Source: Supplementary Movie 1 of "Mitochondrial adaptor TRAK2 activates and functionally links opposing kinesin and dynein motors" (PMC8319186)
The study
TRAK proteins link mitochondria to kinesin-1 and dynein-dynactin, motors that travel toward opposite microtubule ends. The authors use single-molecule TIRF imaging of cell lysates to ask how TRAK2 works with these motors.

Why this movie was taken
It is part of the first, basic description of TRAK2 behaviour, with no added LIS1 (a dynein-binding protein). No cells are in view: lysate of COS-7 cells expressing Halo-TRAK2, which supplies endogenous motors, is flowed with ATP, GTP and free tubulin over surface-attached microtubules at 37 °C. Red: TMR-labelled Halo-TRAK2. Cyan: fluorescent tubulin in dynamic microtubules. Single merged panel. The authors place the plus-end on the right; they define it as the end with higher rates of growth and catastrophe. The methods give 4 frames per second for TRAK2 and one per 10 s for microtubules. The printed clock (minutes:seconds) runs from 00:00 to 00:40. Scale bar 5 µm.

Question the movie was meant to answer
Do TRAK2 particles move along the microtubule, and if so, how and in which direction?

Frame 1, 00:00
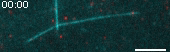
TRAK2 is an adaptor that in cells couples mitochondria to two opposing motors: kinesin-1, which walks toward microtubule plus-ends, and dynein-dynactin, which walks toward minus-ends. Here the mitochondria and cell are gone. Halo-TRAK2 must recruit whatever motors the COS-7 lysate supplies; ATP powers their stepping, while GTP and free tubulin let the track grow and shrink at its ends. The experiment asks whether TRAK2 travels along this track, and whether its direction reveals which motor is driving it. TRAK2 itself is the labelled component, so the motors can only be inferred from its motion.

At time zero one long microtubule, roughly 18 µm, lies across the field with its assigned plus-end to the right, and a second microtubule meets or crosses it nearer the minus-end. One distinct TRAK2 particle sits on the lattice about 1 µm short of the plus-end tip, and a fainter signal overlaps the minus-end region. Most other TRAK2 puncta lie off the microtubules, probably stuck to the glass or briefly near it, and they offer a reference for non-motile particles. A single frame cannot tell whether the near-tip particle has walked there, has just landed, or is simply held; its displacement in later frames will decide.

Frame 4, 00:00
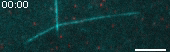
The near-tip TRAK2 particle was not being carried along the track in this interval. It holds its position about 1 µm short of the plus-end for roughly half a second, then dims and is gone. Kinesin-1 and activated dynein typically walk at roughly 0.5-1 µm/s in other in vitro assays, so a stepping motor should have shifted it detectably. It was probably bound briefly, directly or through a non-stepping motor, and then released, although bleaching or blinking of the TMR would look the same. Its loss leaves open how it got there.

The faint signal at the minus-end also fades, so it does not mark a stable TRAK2 population. Off the lattice, one punctum below the crossing stays fixed, consistent with sticking to the glass, while others appear or vanish within a few frames, as expected for brief surface encounters. No clear TRAK2 run is visible yet. The microtubule ends do not visibly move, but under a second is too short to judge growth.

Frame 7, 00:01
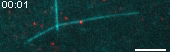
A TRAK2 particle has now engaged the middle of the track, about 4 µm plus-endward of the crossing and 9 µm short of the plus-end. It appears abruptly, with no particle approaching along the neighbouring lattice, so it most likely bound from solution rather than walking in. It is still there a quarter of a second later, with no detectable shift. At typical motor speeds it would have moved only 0.1-0.25 µm in that time, so a motor that has not started stepping, a slow one, or a static attachment all remain possible. It also sits slightly to one side of the microtubule, so adhesion to the adjacent glass is not excluded.

An equally bright punctum off the lattice lasts a single frame, showing that brightness alone does not identify a motor-bound complex. The punctum below the crossing, earlier read as fixed, has faded, so it either detached or bleached. The microtubule ends show no change.

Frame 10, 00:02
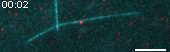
The TRAK2 particle on the middle of the track is anchored and not being transported. It keeps its position and roughly its brightness for another three-quarters of a second, making about one second since it appeared. A motor walking at 0.5-1 µm/s would have carried it about 0.4-0.75 µm, enough to see here, so the earlier idea of a stepping motor at typical speed no longer fits this interval. ATP was supplied, so lack of fuel is an unlikely cause. The complex may carry an inactive motor, opposing motors in balance, or none at all, with TRAK2 holding the lattice directly; sticking to the adjacent glass is also still possible.

This particle outlasts most neighbours: a punctum just off the track persists for three frames and then vanishes, while others flicker in and out. Persistence alone therefore does not show microtubule binding. The tubulin image is renewed about once a second here, and neither end has moved by more than about 0.1 µm over these first two seconds, so the plus-end is not yet visibly growing.

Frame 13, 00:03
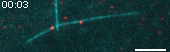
A second TRAK2 particle has just landed on the track, about 0.9 µm minus-endward of the crossing and 4 µm from the minus-end. It is bright and centred on the lattice, and nothing clearly above flicker lies along the neighbouring microtubule a quarter of a second earlier, so it probably bound from the lysate. Seen in only one frame, it has no readable direction. Starting beside the crossing makes it a useful test: a kinesin-1-driven complex would have to pass the second microtubule, whereas a dynein-driven one would have open track to the minus-end.

The mid-track TRAK2 particle is still anchored, now for about 1.75 s, long enough for a motor at 0.5-1 µm/s to have moved 0.9-1.75 µm. This strengthens the case for static attachment, to lattice or adjacent glass. A new off-track punctum also holds still for three frames, again showing that surface sticking can mimic such anchoring.

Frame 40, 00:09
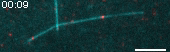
A TRAK2 complex is being transported toward the plus-end. It is the particle that landed beside the crossing at 00:03: it can be followed in every frame as it passes the second microtubule within about half a second and reaches about 7.4 µm beyond it by 00:09, some 6.7 µm short of the tip. It covers 8.3 µm without a clear reversal. Such sustained one-way travel argues against diffusion and points to kinesin-1, though only TRAK2 is labelled. Dynein could still ride along: in reconstituted assays, TRAK complexes carrying both motors moved only toward the plus-end (PMC10011603).

Just past the crossing, the complex slows. From about 00:03 to 00:06 it advances only some 1.3 µm, standing almost still for up to three-quarters of a second at a time, before steady travel resumes. Dimmer TRAK2 appears there and stays behind, about 0.5 µm past the crossing, until about 00:07. The second microtubule or this bound material may have been an obstacle; a brief loss of motor engagement is also possible.

During steady travel the mean is about 1.6 µm/s by the clock. The larger advances of about 1 µm come at every fourth frame, when off-track puncta also turn over most, so they reflect longer gaps between exposures. Between closely spaced frames the complex moves about 0.2 µm, or near 0.75 µm/s if these are a quarter-second apart, matching purified kinesin-1 with TRAK1 (0.75 µm/s; PMC7305210).

The mid-track particle is lost at about 00:05, before the runner reaches its site. Another TRAK2, near the minus-end, has held still since it appeared at 00:09. The plus-end has grown about 0.7 µm, far too slowly to carry the complex.

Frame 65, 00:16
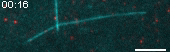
The TRAK2 runner keeps going toward the plus-end until about 00:12 and is then lost from the track. It reaches about 11.6 µm past the crossing, bringing the run to roughly 12.5 µm, and is still at its usual brightness in its last frame, about 2.8 µm short of the tip. In the next frame it is gone. Its normal advance over that gap, about 1 µm, would still have left it on the lattice, and no TRAK2 appears there or at the tip, so it probably detached or bleached instead of walking off the end. Near the minus-end, the other TRAK2 stayed in place for nearly 2 s before fading, and so was bound without transport.

Afterwards, only brief TRAK2 signals touch the lattice, on both sides of the crossing. They stay put from frame to frame while visible and form no consistent path, which suggests separate short encounters; processive runs are infrequent here. Bright off-track puncta still appear, so labelled TRAK2 has not run out.

The plus-end has gained roughly another 0.4 µm since 00:09 while the minus-end shows no clear change, further supporting the assigned polarity and the runner's plus-end direction.

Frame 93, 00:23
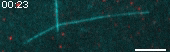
No TRAK2 transport occurs from 00:16 to 00:23, so the plus-end-directed runner remains the only clear run. Contacts with the track are brief or stationary. A faint TRAK2 particle sits on the lattice about 6.5 µm short of the plus-end for roughly half a second without moving, and another flickers at the minus-end for one frame. A brighter one beside the mid-track holds still for about 0.75 s, then fades, but lies slightly off the lattice, so it is probably glass-bound. A punctum off the minus-end repeatedly reappears at one spot, as a stuck, blinking molecule would. Most TRAK2 complexes here therefore probably lack an engaged, active motor.

The plus-end has gained roughly another 0.5 µm. The bright minus-end stays where it was; only a dim tail beyond it is slightly brighter, with no clear lengthening. Growth therefore remains confined to the assigned plus-end, as its polarity predicts.

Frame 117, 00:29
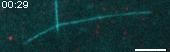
TRAK2 engages the track again but is not carried along it. From 00:26 to 00:28, a particle of varying brightness sits about 1.7-2.2 µm plus-endward of the crossing, and it is gone before 00:29. Its position wavers by no more than about 0.5 µm, with no net advance over 1.5 s; the earlier runner at its steady pace would have covered about 2.4 µm. Probably an inactive motor, opposing motors in balance or direct TRAK2 binding holds it there, with room for slight diffusion, although repeated binding of different molecules at one site could look the same. In other work, TRAK1 alone binds and diffuses along microtubules (PMC7305210); whether TRAK2 does so here is a guess.

Another TRAK2 particle touches the lattice minus-endward of the crossing at 00:26, for one frame. It lies about 3.7 µm from the held particle and is absent in the next frame, so these are probably separate landings. Off-track puncta also stay fixed for over a second, so stalling is not specific to the lattice.

The plus-end has nearly stopped growing, gaining less than about 0.1 µm since 00:23, and the minus-end shows no clear change. Growth has paused without turning into catastrophe.

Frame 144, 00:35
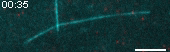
A TRAK2 particle is bound to the plus-end portion of the track, about 2.5-3 µm short of the tip, but it is not being transported. It sits on the lattice from 00:32 to 00:35 with no measurable advance, brightening early and then dimming without moving. In about 3 s, the earlier runner's steady pace would have carried it some 4.5 µm, past the tip. It is also too far back to be tracking the growing end. An inactive motor, balanced opposing motors or direct TRAK2 binding could anchor it. It lies within about 0.1 µm of where the first near-tip particle sat, the tip having since grown away, so a shared sticky site on the lattice or the underlying glass is likely. Off-track puncta again hold still for a second or more.

The plus-end remains paused, with no net change beyond about 0.1 µm; sustained catastrophe would normally remove far more. The minus-end shows no clear change.

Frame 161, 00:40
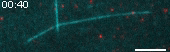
TRAK2 stays anchored near the plus-end to the close of the movie. The particle about 2.5-3 µm short of the tip has been on the lattice since 00:32, about 8 s, without measurable movement. The earlier runner's steady pace would have carried it some 13 µm. Its brightness fluctuates about twofold, dipping around 00:37 and recovering, so the earlier fading was not simple permanent bleaching; blinking or exchange of molecules at a sticky site could explain it. An inactive or balanced motor complex remains possible.

Another TRAK2 appears beside the second microtubule at 00:37, stays in place briefly and fades; a faint signal reappears there near the end. It lies about 0.3 µm to one side of the lattice, so it may be on the glass. A punctum nearby, clearly off the lattice, stays fixed for over 2 s, so the glass can also hold TRAK2.

Neither microtubule end changes measurably, so the plus-end pause continues. The one clear run was plus-end-directed, consistent with kinesin-1, and no minus-end-directed run was seen.

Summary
In cells, TRAK2 links mitochondria to kinesin-1, which walks to microtubule plus-ends, and dynein-dynactin, which walks to minus-ends. Here Halo-TRAK2 can move only if it captures active motors from the lysate. One complex did. It landed about 0.9 µm minus-endward of the crossing at 00:03, passed the second microtubule, slowed just beyond it until about 00:06, then travelled steadily toward the plus-end. It was lost at 00:12, after roughly 12.5 µm, still about 2.8 µm short of the tip, so it probably detached or bleached. Its steady pace was about 1.6 µm/s by the clock. Every other contact was brief or stationary: a near-tip particle gone within a second of 00:00, a mid-track particle held from 00:01 to 00:05, one held near the crossing from 00:26 to 00:28, and one fixed 2.5-3 µm short of the plus-end from 00:32 to 00:40. Meanwhile the plus-end grew about 1.7 µm, nearly all between 00:03 and 00:23, then paused. The minus-end did not measurably change, consistent with the authors' polarity. Most TRAK2 contacts therefore probably lacked an engaged, active motor.

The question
Yes, TRAK2 can move along a microtubule: one complex made a sustained, one-way, plus-end-directed run from 00:03 to 00:12, which fits kinesin-1 and not diffusion. The motor is unlabelled, so this is inference from direction, and dynein may have been aboard: reconstituted TRAK complexes carrying both motors moved only toward the plus-end (PMC10011603). Following the whole track through every frame shows no second directed run and none toward the minus-end; more than twenty other contacts lasting at least two frames went nowhere. With a single run, a directional bias cannot be measured, and dynein-driven transport by TRAK2 is not excluded under other conditions.

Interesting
First, the runner slowed just past the crossing, advancing only about 1.3 µm in nearly 3 s, and dimmer TRAK2 remained there when it left. The second microtubule or bound material may act as a roadblock, kinesin may have briefly disengaged, or dynein may have resisted. Confidence is high for the slowing, low for the cause. Compare many runs at crossings and on bare lattice, and repeat with kinesin-1 or dynein depleted.

Second, true speed is uncertain. Advances of about 1 µm recur at every fourth frame, when off-track puncta also turn over most, so they mark longer gaps between exposures and not motor bursts. The closely spaced frames give about 0.75 µm/s if they are a quarter-second apart, close to 0.75 µm/s for purified kinesin-1 with TRAK1 (PMC7305210). Confidence is high for the uneven timing, moderate for the slower speed. Raw timestamps would settle it.

Third, stationary TRAK2 recurs at fixed sites. The particle at 00:40 sits within about 0.1 µm of the one at 00:00, and a spot beside the second microtubule lights up repeatedly. TRAK2 may bind the lattice directly, carry autoinhibited or opposed motors, or stick to the glass. Confidence is high for recurrence, low for cause. Co-image labelled motors, test purified TRAK2 alone, and map landings after removing the microtubules.

